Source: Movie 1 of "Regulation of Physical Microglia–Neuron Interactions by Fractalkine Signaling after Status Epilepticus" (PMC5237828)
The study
The authors use two-photon time-lapse imaging of mouse brain, in acute slices and in vivo, to study how microglia behave and physically interact with neurons after experimentally induced seizures or glutamate treatment, and which signals are involved.

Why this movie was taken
It is part of the first description of microglia after seizures. A CX3CR1-GFP/+ mouse was injected intraperitoneally with kainic acid to induce seizures (the label 'Kainic Acid' refers to this treatment); brain slices were made 2 h later and the cortex was imaged. Microglia express GFP (green), showing cell bodies and processes; neurons are not labelled. There is a single panel. Per the methods, each time point is a z-stack of 15 planes 3 µm apart, taken every minute. The printed clock (read as h:min) runs from 00:00 to 02:23; the caption gives 140 min, sped up 120×. Scale bar 50 µm. White arrows added by the authors mark events of interest.

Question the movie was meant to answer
How do microglia and their processes behave over time in slices from a mouse that has had seizures, and where in the field do any changes occur?

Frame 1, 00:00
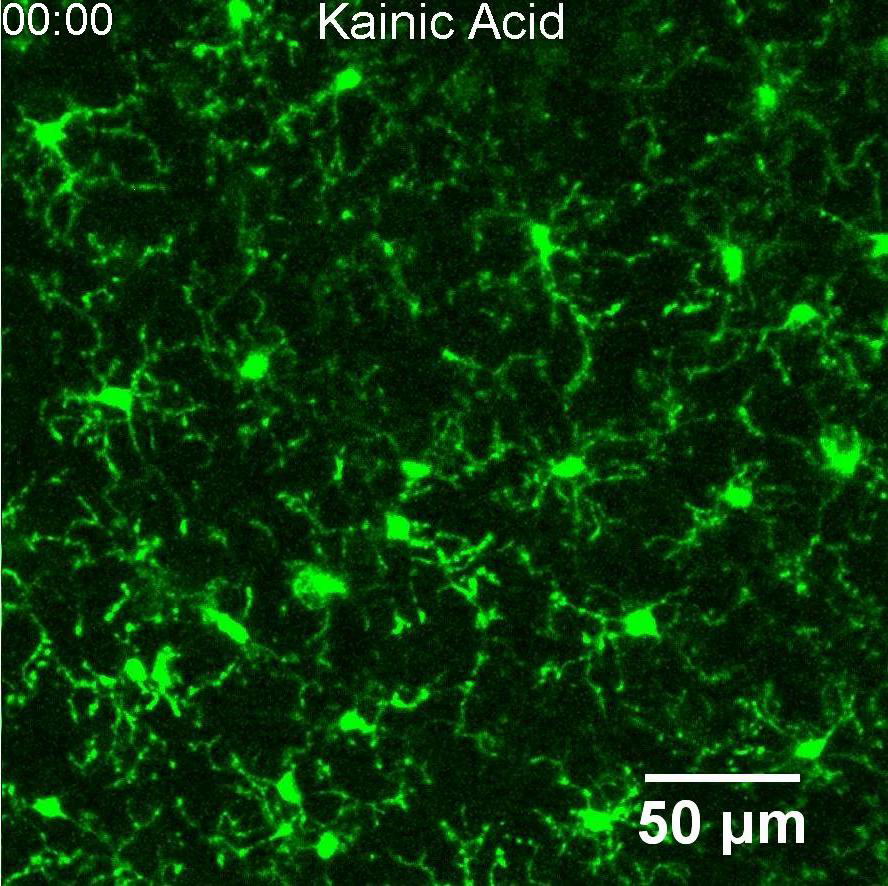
Microglia, the brain's resident immune cells, tile this slice of cortex, each patrolling its own territory. GFP driven from the CX3CR1 locus fills their somata and processes, while the neurons, astrocytes and vessels between them are unlabelled. In healthy cortex the somata stay nearly still as actin-driven processes extend and retract over minutes, sampling synapses and neuronal cell bodies. ATP or ADP released nearby can steer those processes through the receptor P2Y12.

Kainic acid activates glutamate receptors and drives neurons into prolonged, synchronous firing. The experiment asks whether microglia in tissue taken after such seizures still survey evenly, or whether local neuronal signals redirect their processes. Slicing also injures tissue, so it could contribute to any response.

At the start, roughly two dozen somata are mostly spaced tens of micrometres apart, with a few close pairs, and most still carry branched arbors. The cells have therefore not become uniformly amoeboid. Some have stout, short branches or bulbous tips, and one soma looks cupped around a dark space, perhaps an early reaction or contact with an unlabelled cell. Many isolated fragments are probably processes leaving the imaged depth. No obvious shared focus draws the processes together yet; a single frame cannot reveal their motility.

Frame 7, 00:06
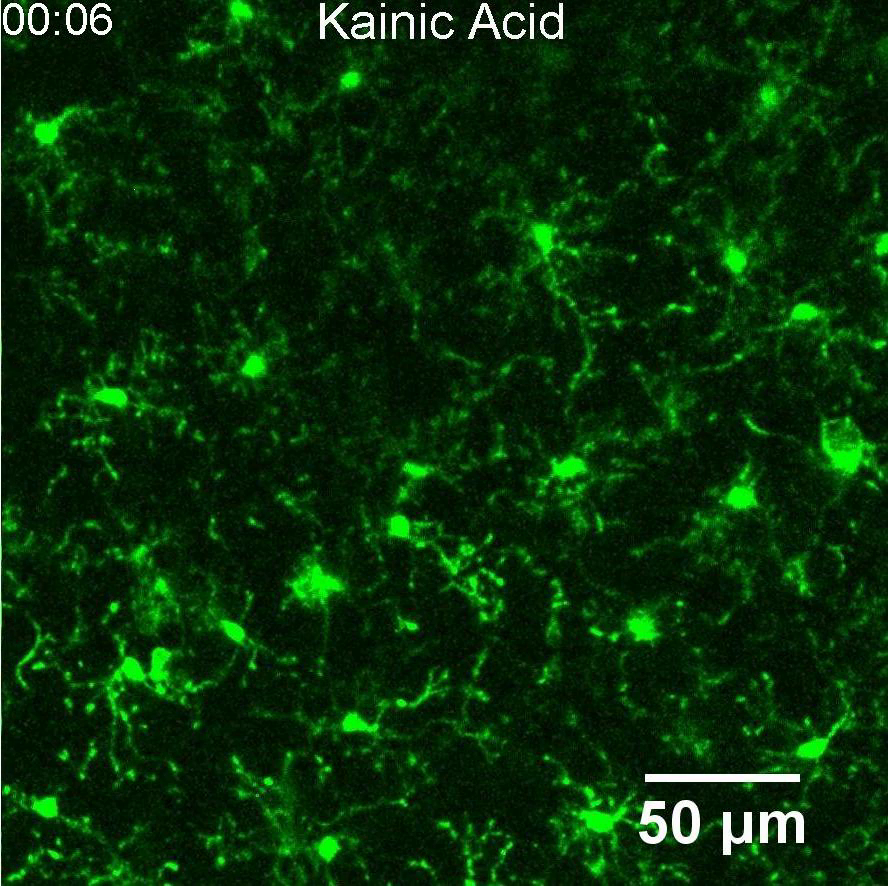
The microglia keep their somata anchored while their fine processes reshape within minutes, so the cells are alive and surveying. Terminal branches of the central pair's arbor, for example, rearrange into a knot of short, curled and bulbous tips.

The clearest local change is in the cupped cell at the field's edge. Its arms now trace a nearly closed rim around a dark space about 12 µm wide, the size of a neuronal soma. It is probably wrapping an unlabelled cell body, though a change in focal depth could also reveal more of an existing cup. Near the close pair of somata, a hazy tuft has become more distinct; it could be processes gathering or a deeper cell coming into view.

I would not read the thinner arbors as seizure-driven retraction. Many cells lose branches together, and one soma fades within about two minutes, too fast for migration, so the imaged depth probably shifted. No shared focus of convergence is evident yet.

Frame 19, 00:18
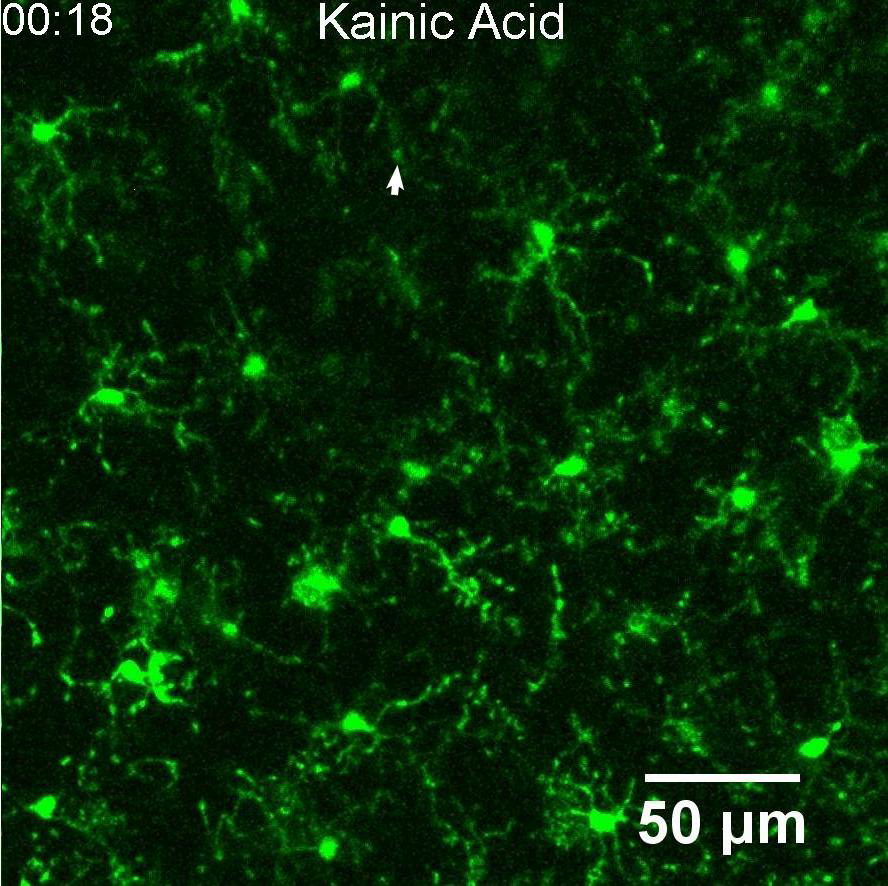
Microglial processes make their first convergence here. Fine twigs below an upper microglial cell form a hazy cloud at 00:12-00:14, then draw together by 00:15 into a compact spot a few micrometres across, still held at 00:18. It lies about 29 µm from that cell's soma, where the authors' arrow stands from 00:09. Twigs meeting at one point suggest a small local source. In other brain slices, NMDA-receptor activation releases purines that draw processes into such convergences through P2Y12 [PMC5770428]; here neither source nor receptor is measured.

Elsewhere the cells keep surveying from fixed somata, without any tissue-wide pull. The upper-central cell now holds out a long lateral branch. In the close pair, one cell curves short, thick arms around a dark space while the other keeps a long, thin trailing branch. The knot at the central pair's tip loosens into a more open spray. Such reshaping probably reflects actin turnover.

The cupped cell keeps its enclosure, now with signal across its face, which strengthens the case for lasting contact with an unlabelled cell body. Two somata dim in place, more likely from focal drift than from cell death.

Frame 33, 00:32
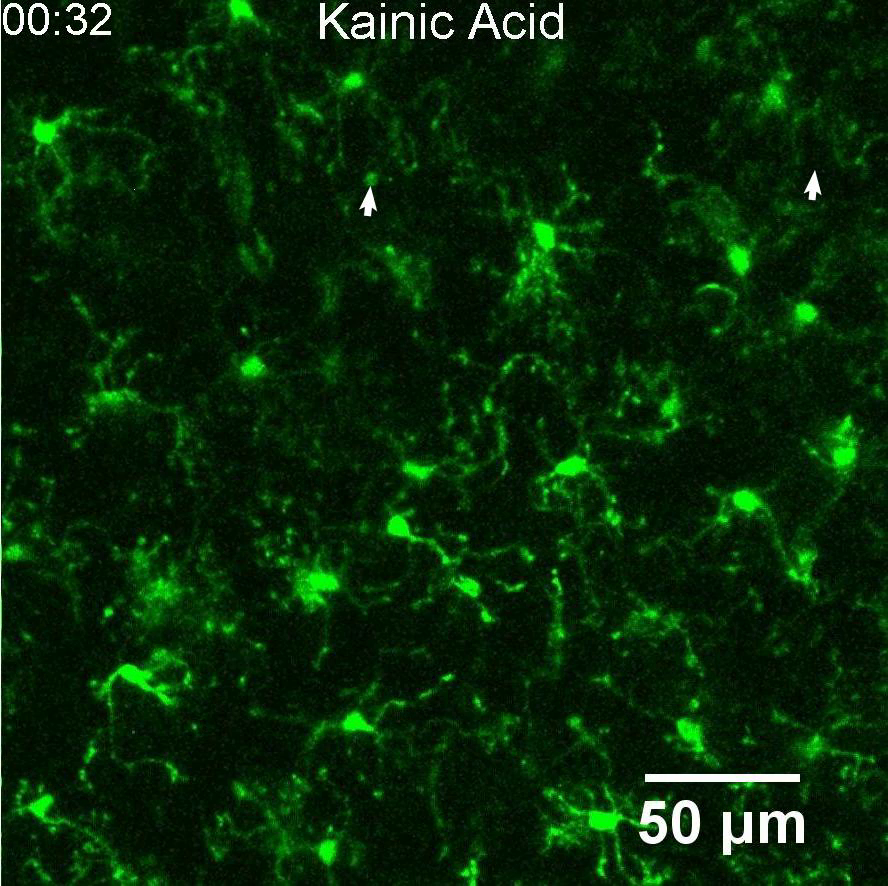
Microglial processes let go of one meeting point and gather at another nearby. The first compact spot is brightest at about 00:19, spreads by 00:21 and is gone by 00:22. From about 00:24 fine twigs collect roughly 12 µm away, and by 00:31-00:32 they have condensed into a second compact ball, which the authors' moved arrow marks. Because the first spot dissolves before the second forms, this looks like two short local cues, perhaps purines, rather than one tip advancing steadily. A second arrow, from 00:31, marks faint processes below a cell in the upper right, where nothing has gathered yet.

Other arbors condense. The upper-central cell's lateral branch fades to a barely visible thread as the cell gains a short, dense spray. The central pair's branch gathers into a compact swelling, probably as actin and cytoplasm accumulate at a thickening tip.

The cupped cell's rim becomes less complete, so I now hold "lasting contact" less firmly. Near the lower right, one tuft brightens as a neighbouring soma fades; uneven focal drift could explain both.

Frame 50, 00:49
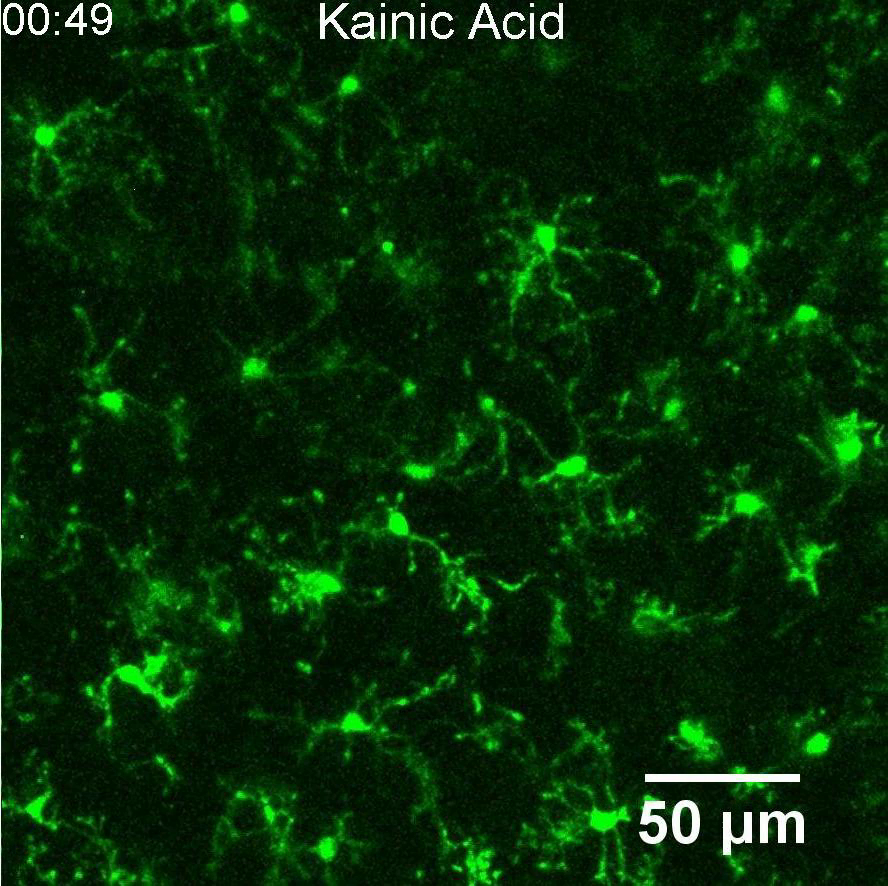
Convergence now recurs at a new place, as microglial twigs below the upper-right cell draw in from about 00:35 and condense by 00:39 into a compact ball at the authors' second mark. The ball is brightest near 00:42 and dimmer but still compact at 00:49. The ball at the first mark holds until 00:35 and opens into branched twigs by 00:36-00:39. The two sites lie far apart and act minutes apart, favouring small, short-lived local cues over one tissue-wide source; the cue itself is not measured.

Elsewhere a few processes dominate their arbors. The upper-central cell's lateral branch brightens again along its old, nearly faded path from about 00:39, into an arc some 40 µm long, probably as the thread refills with cytoplasm. The elongated cell below it reaches toward a bulb roughly 30 µm from its soma. The central pair's swelling reopens into a branched tuft, so that condensation was reversible.

The cupped cell regains a hooked arm by 00:47-00:48, but granular signal fills the former dark space, so whether it still encloses a cell is unclear. Somata that brighten in place at the left and lower right probably reflect focal drift.

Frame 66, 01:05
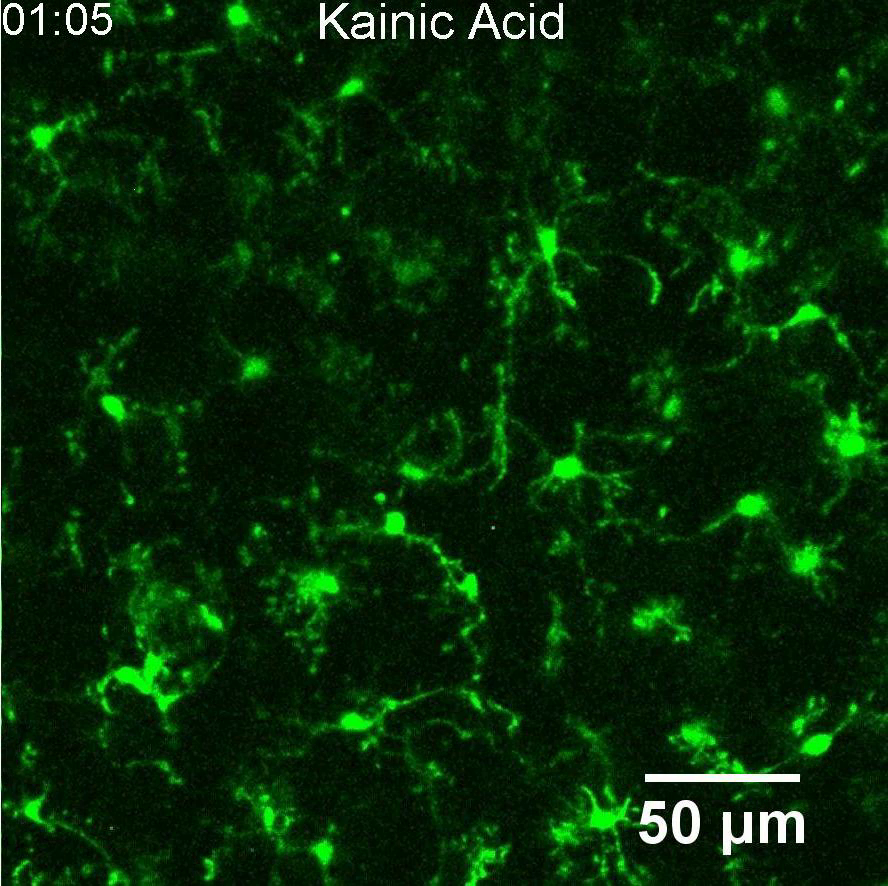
Microglia are now growing and withdrawing single long processes in quick succession, still from anchored somata. The upper-central cell sends a descending branch toward the elongated cell below, and around 00:52-00:54 it overlaps that cell's upward process. Both then shorten: the descending branch falls to about 20 µm by 01:05, thickening at its tip and withdrawing fastest after 01:02. Mutual avoidance between neighbouring microglia is possible, though fading of a local cue would fit equally well.

Meanwhile the upper-central cell lengthens a second descending process, which meets, end to end, a strand already lying beside the elongated cell by 01:01-01:03. The upper part is clearly the upper-central cell's; the lower part may belong to another cell. At the right, a rounded cell grows a thick-based process from about 00:57 and its soma tapers toward it.

The ball at the authors' second mark dwindles and is gone by about 01:00, completing that convergence. The central pair's tuft condenses into a compact bulb again, showing that this state recurs and reverses. The elongated cell's bulb is no longer distinct. The cupped cell's arms have opened into separate short branches, so contact that has ended fits better than lasting contact.

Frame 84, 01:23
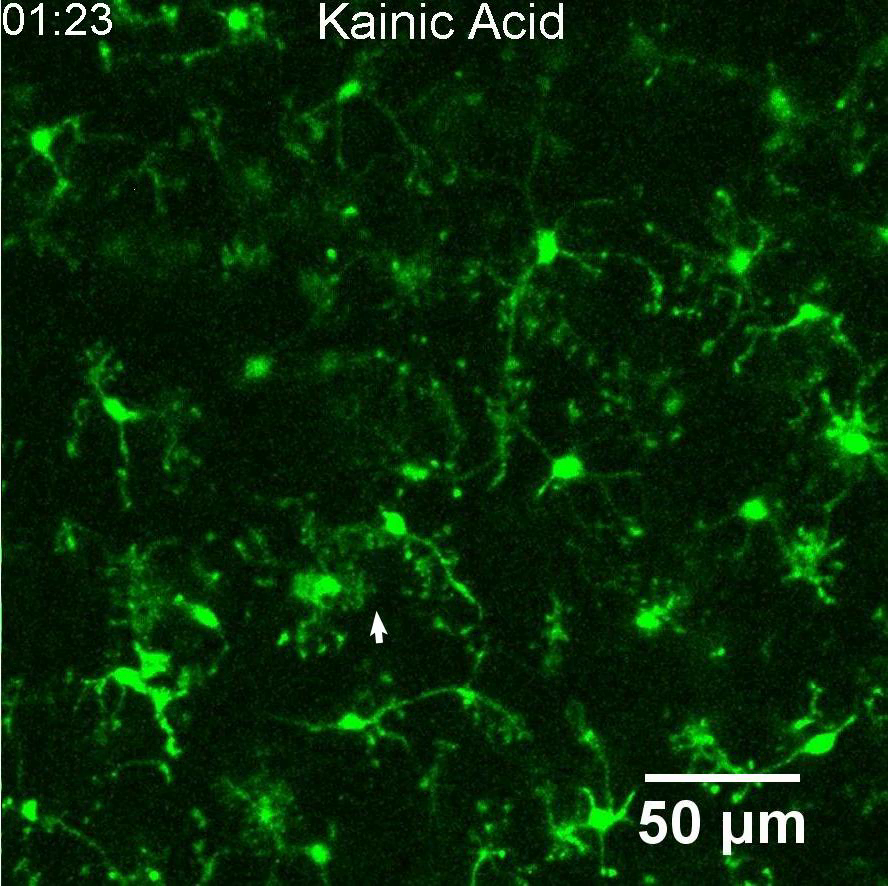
Microglia keep switching between extension and withdrawal while their somata stay anchored, so many of the long processes seen earlier are temporary probes. At the right, the rounded cell withdraws its thick-based process by about 01:14 and its soma rounds up. The cell below the upper-central one also loses most of its spray, leaving short stubs amid scattered puncta that are probably process segments crossing the imaged depth.

At the lower left, an elongated microglial cell and the close pair become linked. A curved process runs from its soma to the pair's arm, brightens by 01:13-01:15, and is thin and broken by 01:23, so this looks like a passing contact between neighbours. Over the same minutes the close pair's lower arm lengthens by roughly 10 µm. These opposite changes in one field suggest local cues rather than a tissue-wide signal.

The upper-central cell's descending shaft persists and thickens near its soma. The central pair's bulb slims by 01:14, then its shaft bears side twigs by 01:20, as if stored cytoplasm and actin were redeployed into branches.

The authors mark a dark gap beside a bushy cell from 01:18, but I see no clear convergence there yet.

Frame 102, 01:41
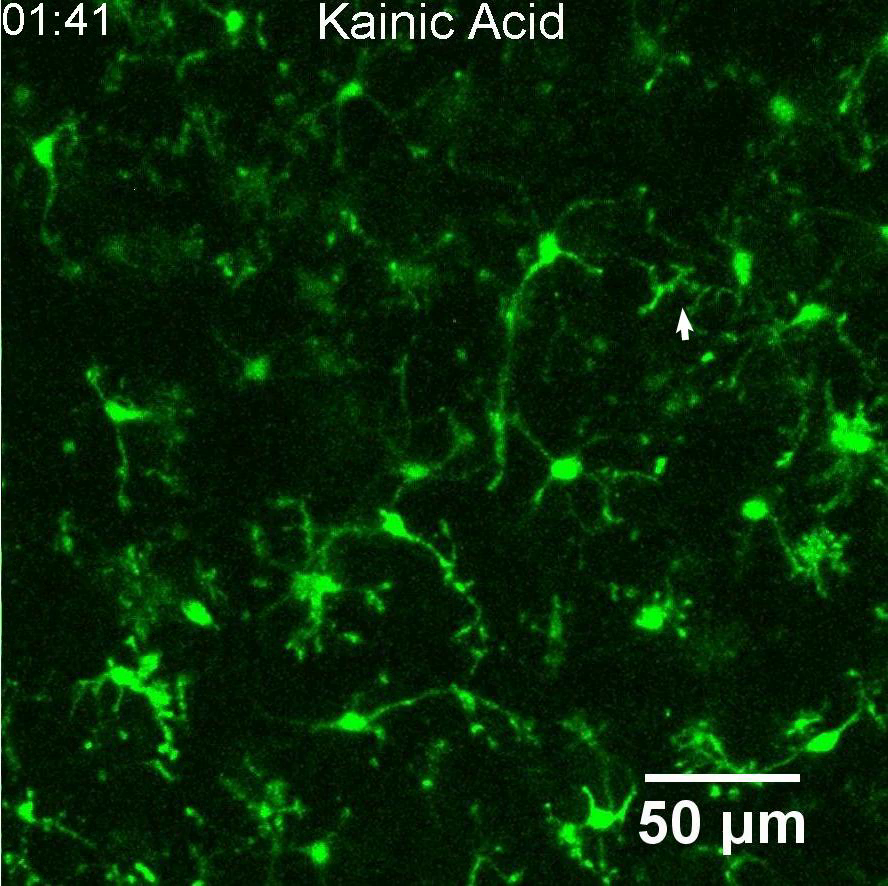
Two microglia now send processes to the same small spot while their somata stay anchored. At the marked gap, twigs reach in from the bushy cell, and a side branch grows toward them from the central pair's shaft; they meet in a compact knot at 01:31-01:32. The central pair's branch has withdrawn by 01:35, and the knot opens into a few stubby tips still carried by the bushy cell at 01:41. The contact is brief on one side and lasting on the other.

A second gathering forms between the upper-central cell and its right-hand neighbour. The lateral arc's end thickens by 01:32, then a branched cluster appears around 01:38 and sharpens by 01:41, as curved processes reach in from the neighbour's side. Convergence of this kind in other brain-slice work depends on P2Y12 [PMC5770428], so ATP or ADP is a plausible cue, though it is untested here.

The stubby cell below the upper-central one regrows: one process thickens from 01:29 and ends in a bulb about 30 µm away, while a second branch becomes connected by 01:38. The upper-central shaft persists, so some long processes are stable.

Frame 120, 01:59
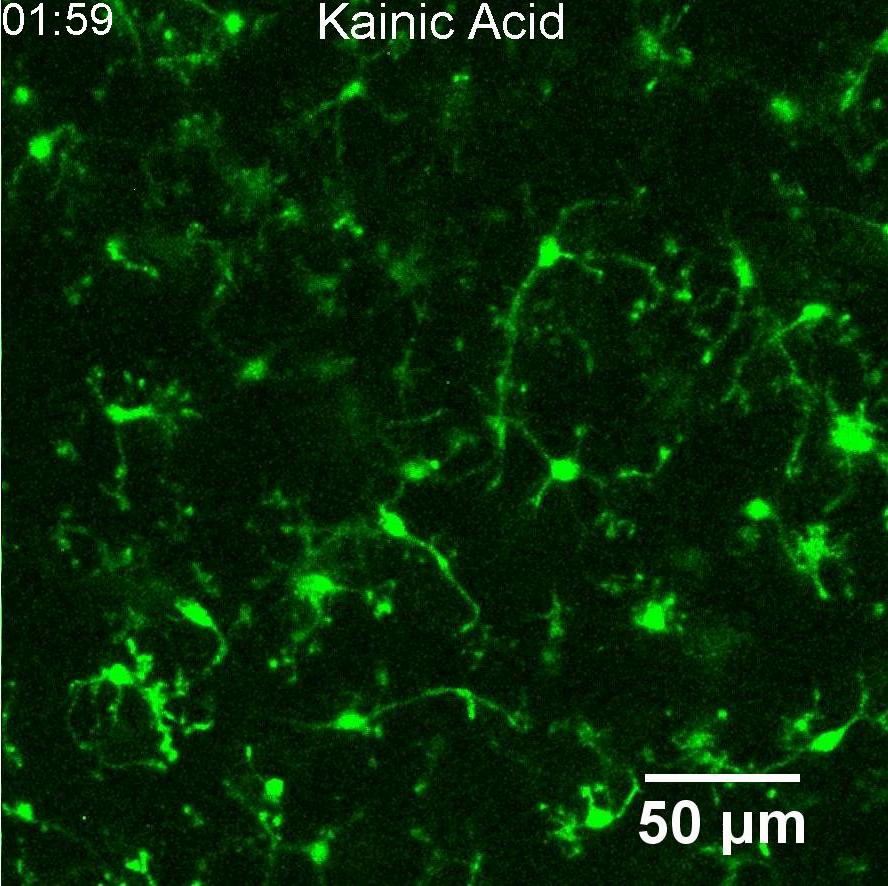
Microglial processes complete a convergence here: they gather at one spot, condense and loosen again while the contributing somata stay put. Between the upper-central cell and its right-hand neighbour, the branched cluster becomes a denser rosette by 01:44 and a compact ball by 01:47. It opens into bulbous tips by 01:50, which form a loose ring by 01:53 and are still there at 01:59. The build-up and loosening, about 12 minutes from first cluster, fit a short local burst of a cue such as ATP that is then degraded, though the cue is not measured. The upper-central cell's lateral arc persists, so its tip reorganised without the whole process withdrawing.

At the gap beside the bushy cell, the stubby tips left by the earlier knot draw together again from 01:57, within about 5 µm of the first meeting point.

At the lower left, the elongated cell re-extends a curved process of roughly 20 µm between 01:47 and 01:53, along the route of its earlier link to the close pair. The pair holds thin arcs around a dark space by 01:59, probably an unlabelled structure. A round body below them sharpens from 01:50; focal drift could explain that.

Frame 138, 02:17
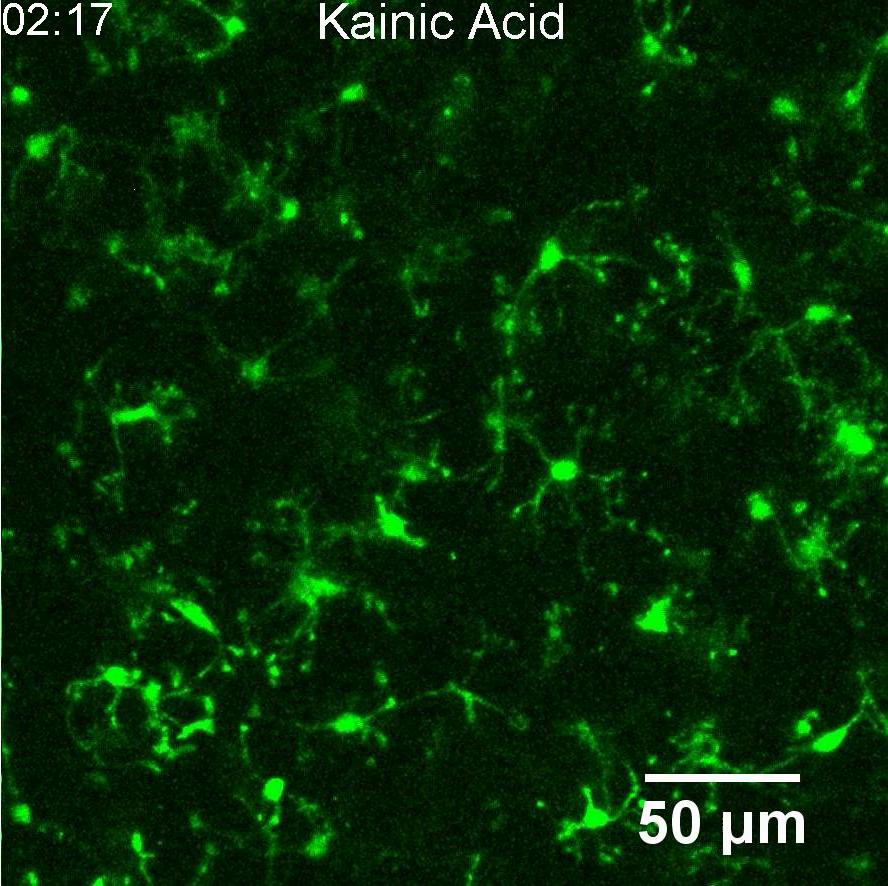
Microglia withdraw long processes here while new contacts form nearby, and their somata stay anchored. In the central pair, the roughly 40 µm process thins beyond its midpoint until only a thread is left by 02:07-02:08; the thread is lost within a minute, leaving a stout shaft of about 22 µm. This then shortens steadily at about 1.5-2 µm/min, to roughly 10 µm by 02:17. The far half may snap or drain below detection before the shaft's cytoskeleton pulls in. At the gap beside the bushy cell, the second knot stays compact until about 02:03 and opens by 02:05. Convergence has now occurred twice at that spot, so a cue may recur there.

At the lower left, the elongated cell's curved process bends on toward the close pair, thickens and reaches its arbor by 02:08. By 02:17 it is a faint, broken strand, as puncta gather at its former bend from 02:14; they may be tips from the neighbouring pair or fragments of the process itself. The pair's arbor breaks into bulbous tips at 02:02, then rebuilds as thick curved arms.

Tips at the upper convergence site stay loose and beaded without forming another ball. The upper-central shaft becomes thin and beaded.

